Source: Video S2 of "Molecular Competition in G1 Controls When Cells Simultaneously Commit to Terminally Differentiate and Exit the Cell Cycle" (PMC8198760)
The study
The authors use live single-cell imaging of mouse OP9 preadipocytes to follow cell cycle and fat-cell differentiation together in the same cell.

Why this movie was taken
To illustrate the dual-reporter line by following one tracked cell and its daughters. Top left and right: citrine tag on endogenous PPARG, the master adipogenic regulator (green), for daughters 1 and 2. Top middle: Geminin(1-110)-mCherry (red), the APC/C reporter, which falls in mitosis and rises again near the end of G1. Bottom left: H2B-mTurquoise, nuclei (grey). Coloured outlines are nuclear segmentation. Bottom right: intensity traces against hours, with moving dots for current time; orange and blue are probably PPARG in the two daughters, grey probably geminin. Treatment is presumably the standard protocol: DMI adipogenic cocktail for 48 h (dashed line), then fresh medium with insulin to 96 h. Images every 12 min, 10x objective; no scale bar.

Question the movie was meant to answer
How do PPARG level and cell cycle state change over time in one cell and its daughters?

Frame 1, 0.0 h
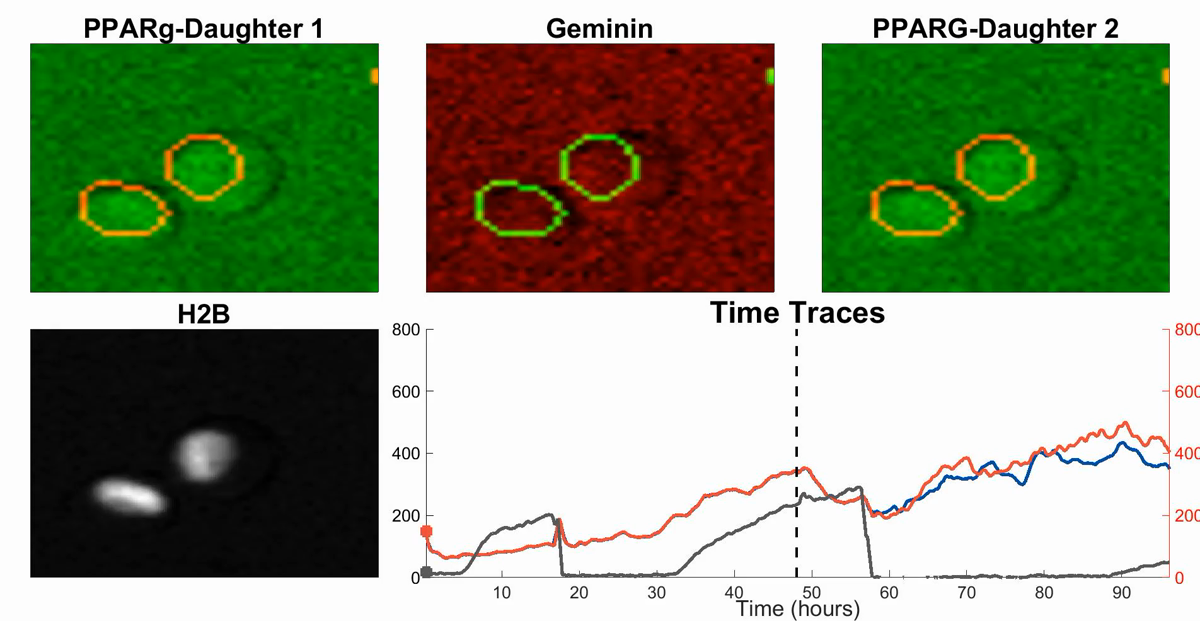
OP9 preadipocytes are committed fat-cell precursors that can still divide, and each must decide whether to keep cycling or leave the cycle and become an adipocyte. In adipogenic models generally, dexamethasone and IBMX in the DMI cocktail induce C/EBPβ, which switches on PPARG. PPARG and C/EBPα then reinforce each other until the fate holds without the stimulus. The geminin fragment reports the competing programme: APC/C destroys it from mitosis through most of G1, and it builds up once APC/C is shut off near S-phase entry. Following citrine-PPARG and geminin in one lineage asks how PPARG rises across divisions, and whether the daughters still cycle once cocktail is removed at 48 h.

At the start the tracked cell is undifferentiated and in G1 or quiescence, with APC/C active. Geminin is indistinguishable from background in both outlined nuclei and near zero at the trace's current dot. PPARG is faint, only slightly above background within the nuclei, at about 150 units. One nucleus is round, while its neighbour is narrow and brighter in H2B, so its chromatin is more compact. They could be sisters fresh from mitosis, with concentrated nuclei inflating the PPARG reading, but no division has been seen, so this is a guess.

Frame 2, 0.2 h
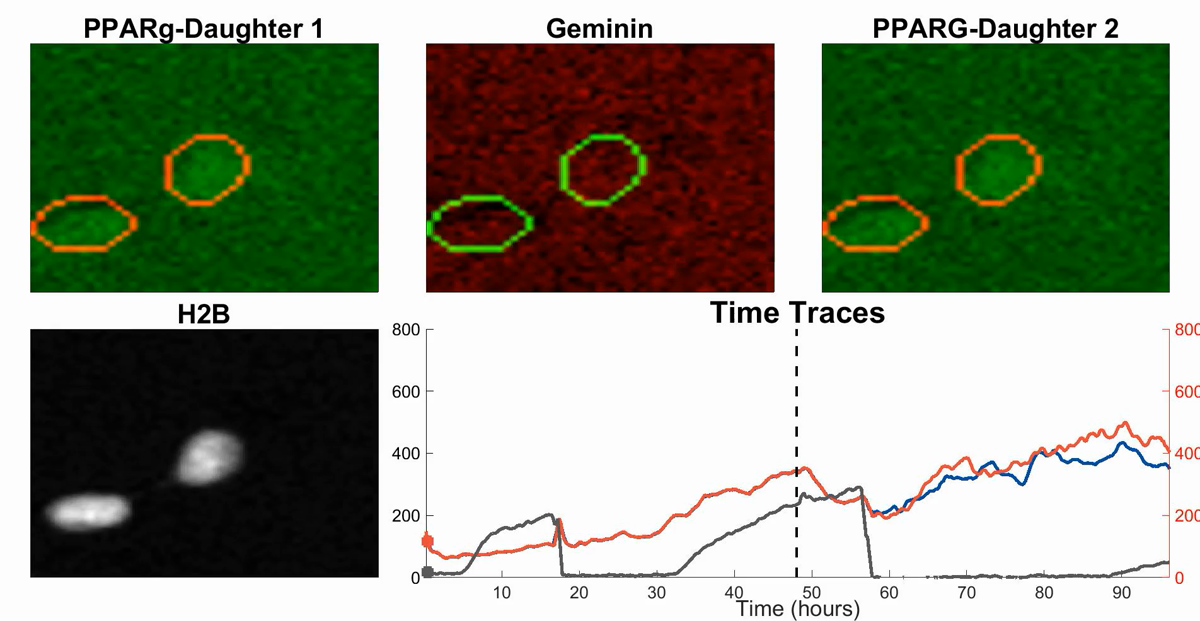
The two nuclei now look like sisters finishing a division, which strengthens the earlier guess. As they move apart, a faint H2B-positive thread spans the gap, and the rounder nucleus is drawn to a point where the thread meets it. That is probably a thin chromatin bridge being stretched as the daughters crawl away from each other, though H2B in a remaining cytoplasmic bridge could look similar. Both nuclei have also enlarged and the narrow one has widened, as expected when chromatin decondenses and cells flatten back onto the dish in early G1.

Geminin stays at background, consistent with APC/C still active after mitotic exit. PPARG on the trace falls from about 150 to 115 units within 12 minutes. Dilution as nuclei spread and flatten probably explains much of this. PPARG turns over quickly in adipogenic cells, so degradation may contribute, but the drop is not evidence of a fate change.

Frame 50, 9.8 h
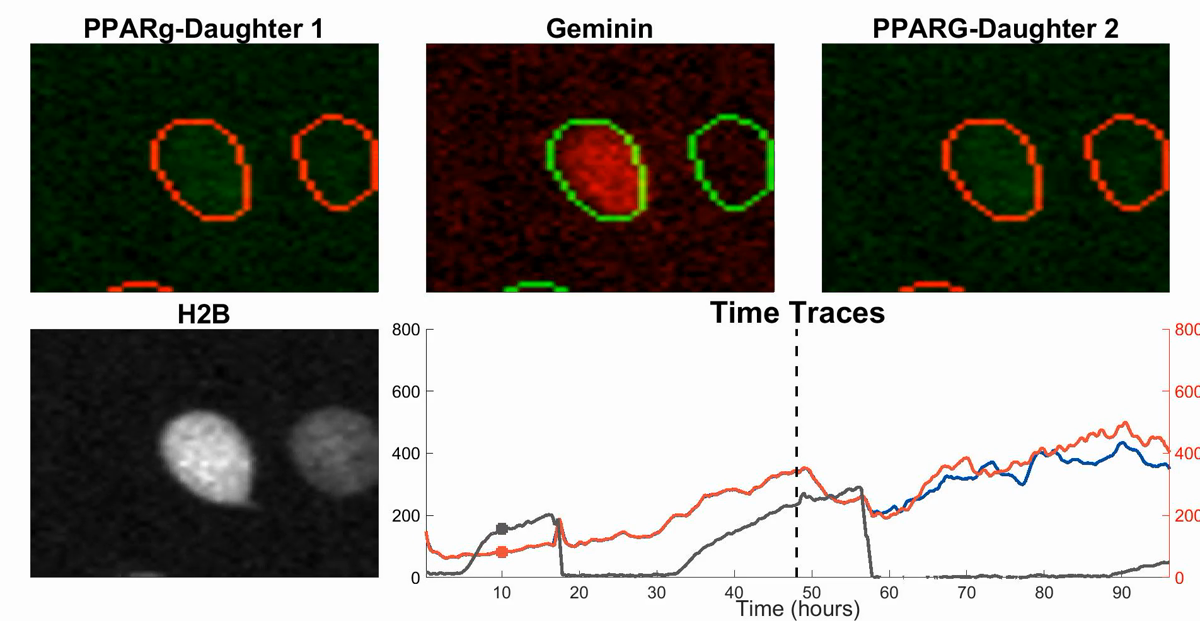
The tracked cell has left G1 and committed to another division cycle while PPARG is still low. Geminin stays at background until about 5 h, then climbs quickly to about 155 units and is now rising more slowly. CDK2 and Emi1 probably shut off APC/C-Cdh1, letting the reporter accumulate as S phase begins. The neighbouring nucleus, dimmer in H2B, remains geminin-negative, so entry is not synchronous across the population.

PPARG bottoms out near 65 units at about 3 h and recovers to about 84. The nucleus roughly doubles its area between 0.2 and 3 h while its PPARG concentration halves, so the amount per nucleus hardly changes: the early fall is the nucleus spreading after mitosis, not loss of PPARG. The slow recovery, in a nucleus that keeps enlarging, is a real gain. Early adipogenic signalling is therefore building PPARG without stopping this cell from cycling.

The nucleus first trails a long, thin H2B tail, which shortens within about 3 h to a small point and swings to the opposite side as the nucleus rotates. That favours a severed chromatin bridge over cytoplasmic H2B, and it evidently does not block S-phase entry.

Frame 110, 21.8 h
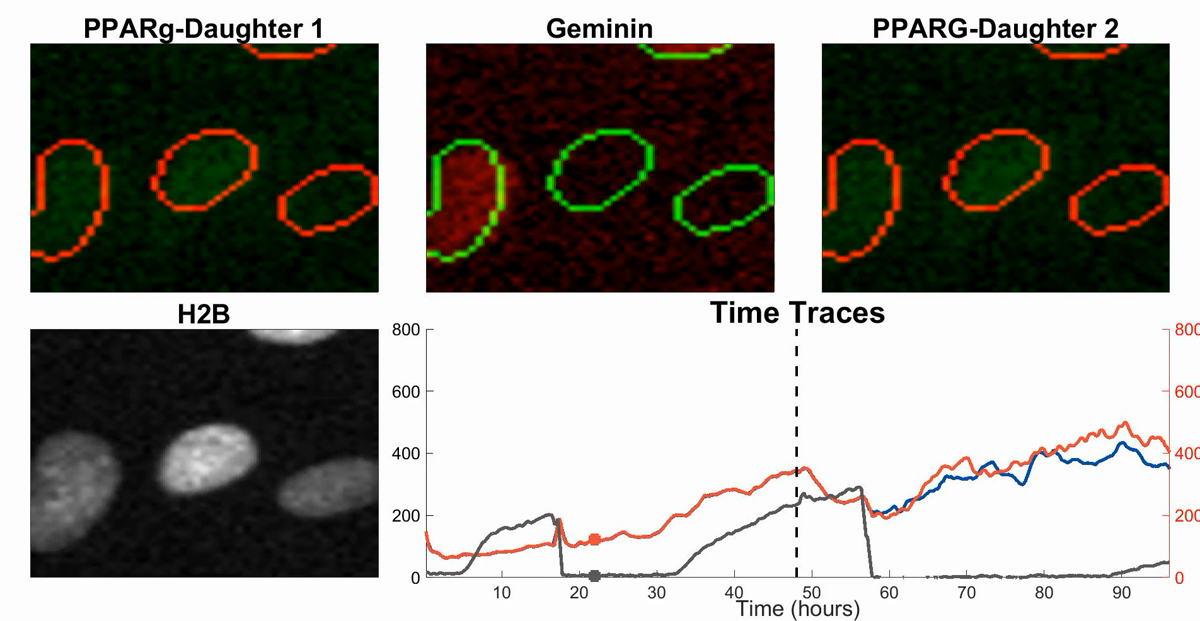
The preadipocyte completes a full division inside the cocktail, so adipogenic induction has not yet forced it out of the cycle. Geminin climbs to about 200 units by 16 h, spreads through the cell when the nuclear envelope breaks down near 16.8 h, and is destroyed between metaphase at 17.2 h and anaphase at 17.4 h as APC/C reactivates. S, G2 and M together took about 12 h. The tracked daughter then enlarges and stays geminin-negative, in G1 or early quiescence, while another nearby cell is geminin-positive.

PPARG spikes to about 190 units at metaphase, when its signal fills the contracted cell, and is back near 100 within two hours. A thick, rounded cell explains this better than a burst of synthesis or compact daughter nuclei, because the spike peaks before the sisters separate. Before mitosis the mother's nucleus had grown by two thirds while PPARG concentration also rose, so its total more than doubled, and the tracked daughter starts with roughly half of it. PPARG is now near 120, above the 65–80 seen at a similar time after the first apparent division, so its baseline is rising across the cycle.

A thin H2B thread again spans the separating sisters, probably a second chromatin bridge. The tracked nucleus keeps a pointed tail for about three hours, then smooths.

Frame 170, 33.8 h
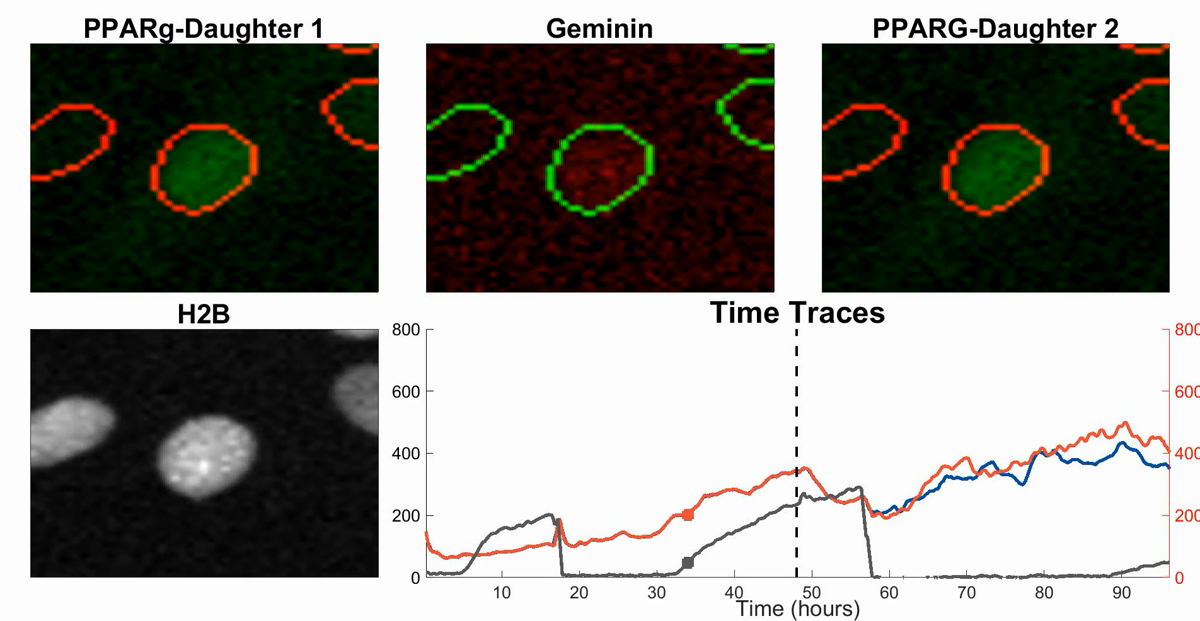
The preadipocyte stays in G1 or brief quiescence for about 15 h after its division, then commits to another cycle as PPARG climbs. Geminin leaves background only near 32.5 h and reaches about 45 units, now faintly visible in the nucleus, so APC/C-Cdh1 has just been shut off, around S-phase entry. The previous geminin-negative phase lasted only about 5 h, so the cycle is slowing before it stops. PPARG is known to raise CDK inhibitors such as p21 in adipogenic cells, which could lengthen G1, but crowding or the cocktail itself might too.

PPARG hovers at 120–145 units until about 30 h, then rises to about 200, starting before geminin. The nucleus does not shrink, so this looks like real accumulation rather than concentration at mitosis, probably early C/EBPα feedback. Evidently this PPARG level does not block S-phase entry. A nearby nucleus stays almost PPARG-negative, showing uneven progress between cells.

The tracked nucleus is now rounded and tail-free, with bright H2B foci, probably chromocentres.

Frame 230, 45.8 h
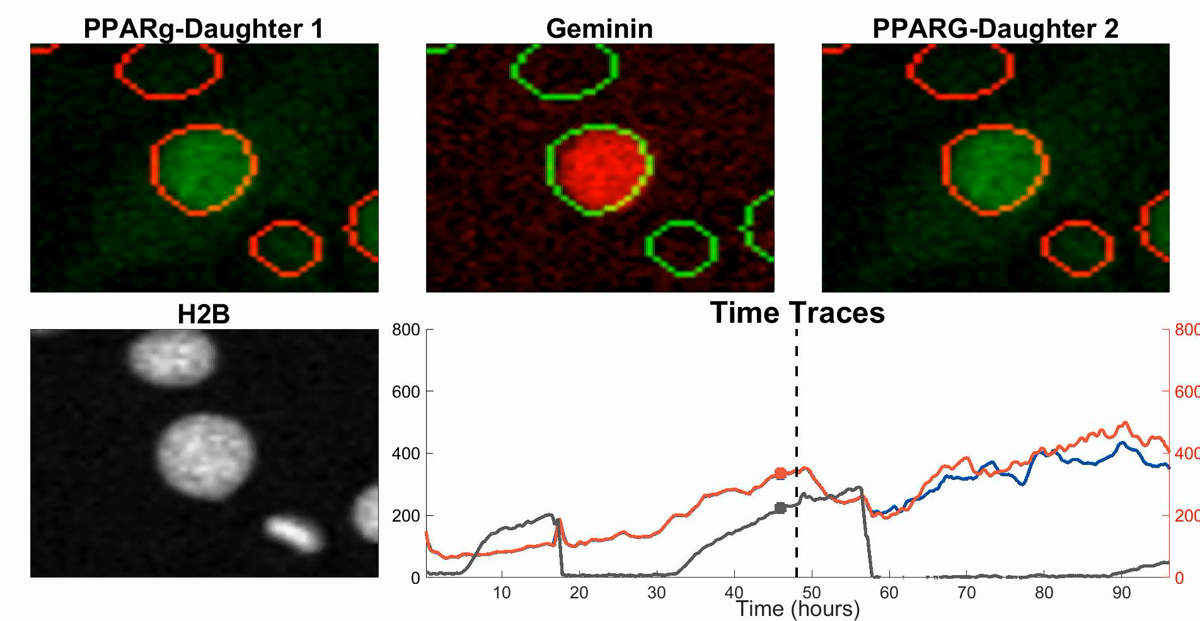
The preadipocyte now runs both programmes at once, passing through S phase and probably into G2 while PPARG keeps accumulating. Geminin climbs steadily from about 45 to 225 units without collapsing, so APC/C stays off and the cell has not entered mitosis. It needs about 7.5 h to reach 150 units, against about 4.5 h last cycle, and this geminin-positive phase has already lasted about 13 h, longer than the previous 12 h. S/G2 now seems to be lengthening as well as G1.

PPARG rises from about 200 to 280 units by 38 h, pauses, then reaches about 335. The nucleus does not shrink, so its total PPARG has increased by about 70%, probably through C/EBP-driven synthesis with cocktail still present. High PPARG therefore does not stop a cycle already under way.

A neighbour enters mitosis beside it: its nucleus is uncondensed at 45.2 h, breaks into ragged condensed chromosomes at 45.4 h, forms a bar at 45.6 h, and by 45.8 h the remaining bright bar holds about half of the chromatin, as expected after anaphase. Its geminin was barely above background beforehand, so the reporter is weak in some cells and an apparently geminin-negative neighbour is not necessarily out of cycle.

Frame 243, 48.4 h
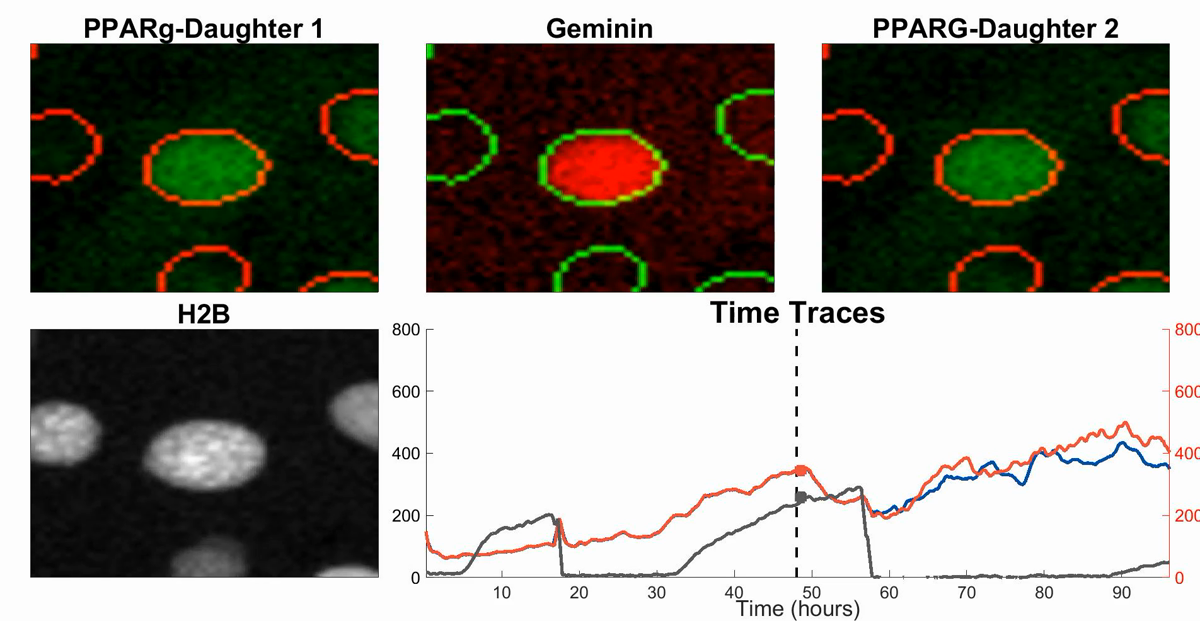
The preadipocyte reaches cocktail withdrawal at 48 h still in S or G2, with both programmes running. Geminin edges up from about 225 to 240 units, then steps to nearly 260 just after 48 h. The signal between cells is unchanged at that moment, so the cause of so abrupt a step is unclear, but APC/C clearly remains off. PPARG barely moves, from about 335 to 345 units. Losing dexamethasone and IBMX should weaken the C/EBPβ drive, but 24 minutes is too short to show whether PPARG feedback can sustain itself.

The nucleus stretches from round to oval at similar area, so it is not rounding for mitosis; cytoskeletal tension as the cell spreads or migrates probably reshapes it.

The neighbour's compact H2B bar expands within 12 minutes into a small, dim, round nucleus that keeps half of the original chromatin and then enlarges, so that cell has left mitosis with one daughter in view. Its geminin stays at background, as expected in early G1, although the reporter was already weak in its mother. Some neighbours carry visible PPARG, others almost none, so progress is uneven.

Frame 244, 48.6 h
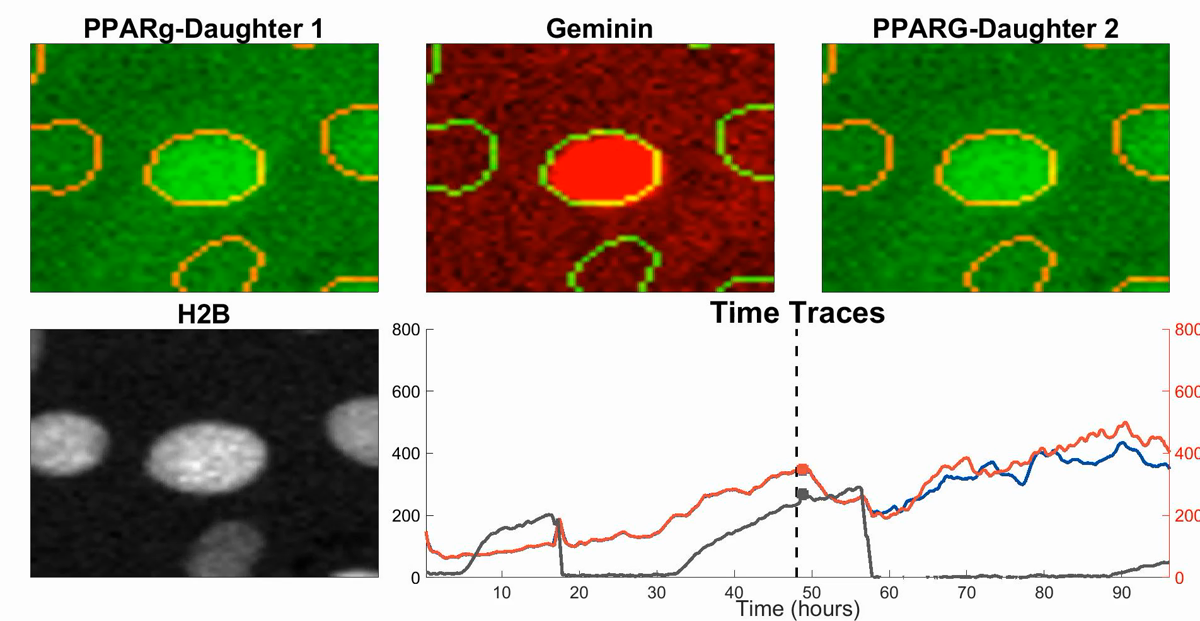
The tracked preadipocyte has not measurably changed state in these 12 minutes: it is still in S or G2 with high PPARG, now without a full cocktail. PPARG signal brightens inside the nuclei, across the cytoplasm and in cell-free space alike, and the geminin channel does the same, while the traces stay near 350 and 270 units. A cell cannot make PPARG in every compartment at once, so this is most likely autofluorescence from the fresh medium, which the quantification subtracts almost completely. The movie opened with the same bright, quickly fading background, when the cocktail medium was presumably also fresh.

Geminin gains only about 10 units on its trace, so whatever leaks through from this background is small beside the signal, and the cell-cycle reading is unchanged.

H2B shows the tracked nucleus still large and oval, with no chromosome condensation. The dim neighbour, the newly divided cell, changes from round to a slanted oval, as expected if it is spreading in early G1.

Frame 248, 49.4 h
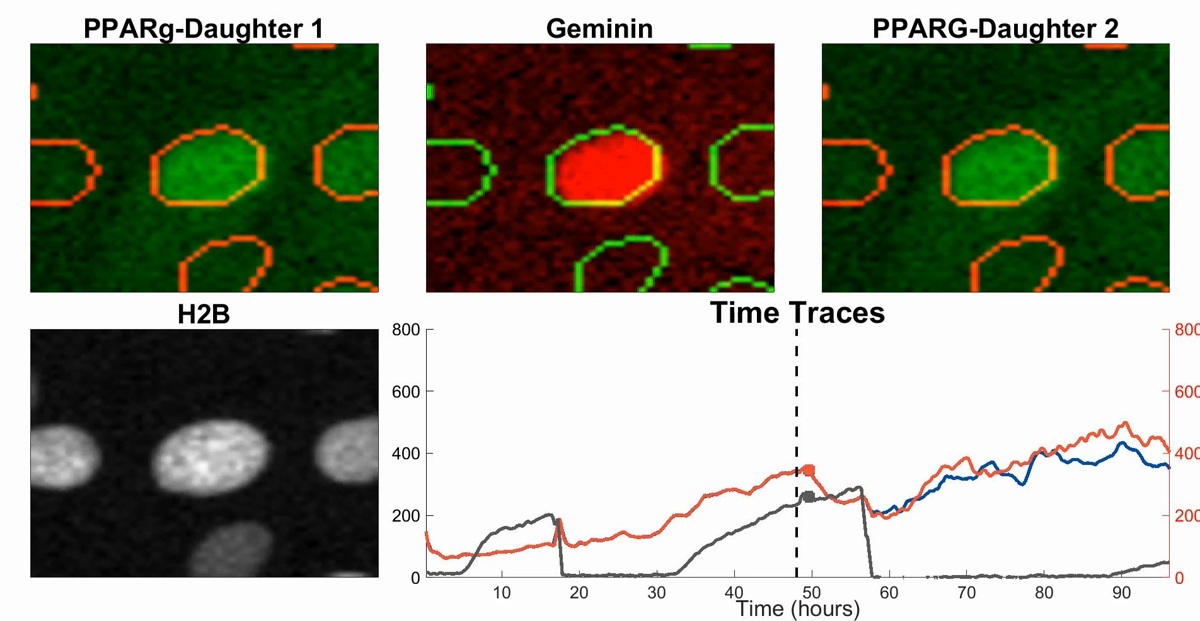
The preadipocyte is still making PPARG at close to its earlier rate, more than an hour after cocktail removal. Its trace holds near 350 units at almost unchanged nuclear area. In other adipogenic-cell studies, PPARG has a half-life of about one to a few hours, so a sudden stop in synthesis should already show as a fall. Existing PPARG mRNA, lingering C/EBPβ or feedback from PPARG itself could each sustain production this long, and the plateau cannot yet separate them.

The cell remains in S or G2: the nucleus is large and oval, its chromatin is uncondensed and geminin stays high. Geminin eases from about 270 to 260 units as the background fades, so part of its step at the medium change was probably background leaking into the reading rather than new protein.

Nuclei and surrounding space dim together in the PPARG images, steeply at first and then slowly, while the trace stays flat. This is not PPARG loss; it fits fading autofluorescence of the fresh medium, perhaps riboflavin bleaching. The newly divided neighbour stays geminin-negative with little PPARG.

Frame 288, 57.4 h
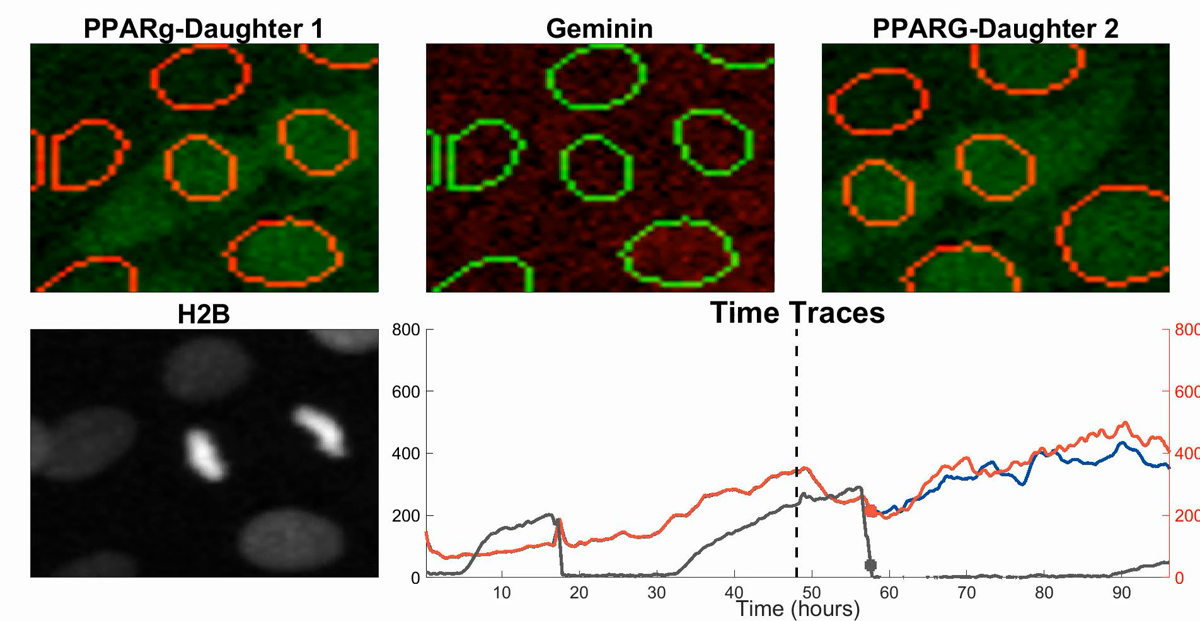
The preadipocyte finishes its long cycle by dividing, more than nine hours after cocktail removal. The nucleus grows by about a quarter and stays uncondensed until about 56.6 h. Geminin reaches about 290 units, falls first because it spreads through the cell as the nuclear envelope opens, and is destroyed between metaphase at 57.2 h and 57.4 h, when H2B shows two compact, separated chromatin masses in late anaphase or telophase. This geminin-positive phase lasted roughly 24 h, twice the previous one, so S/G2 did lengthen.

PPARG falls from about 350 to 245 units between roughly 49.5 and 53 h, well before mitosis, then levels off. The nucleus enlarges by nearly a fifth over the same hours, so its total PPARG drops only about 15–20%: close to half of the fall is dilution. The rest probably reflects weaker C/EBPβ drive exposed by rapid PPARG turnover. The plateau suggests continuing synthesis, perhaps from partial feedback.

PPARG then drops to about 215 and its signal fills the dividing cell, as expected once the nuclear envelope breaks down. No mitotic spike appears here, where the cell stays long and flat, which fits the earlier spike having come from a thick, rounded cell.

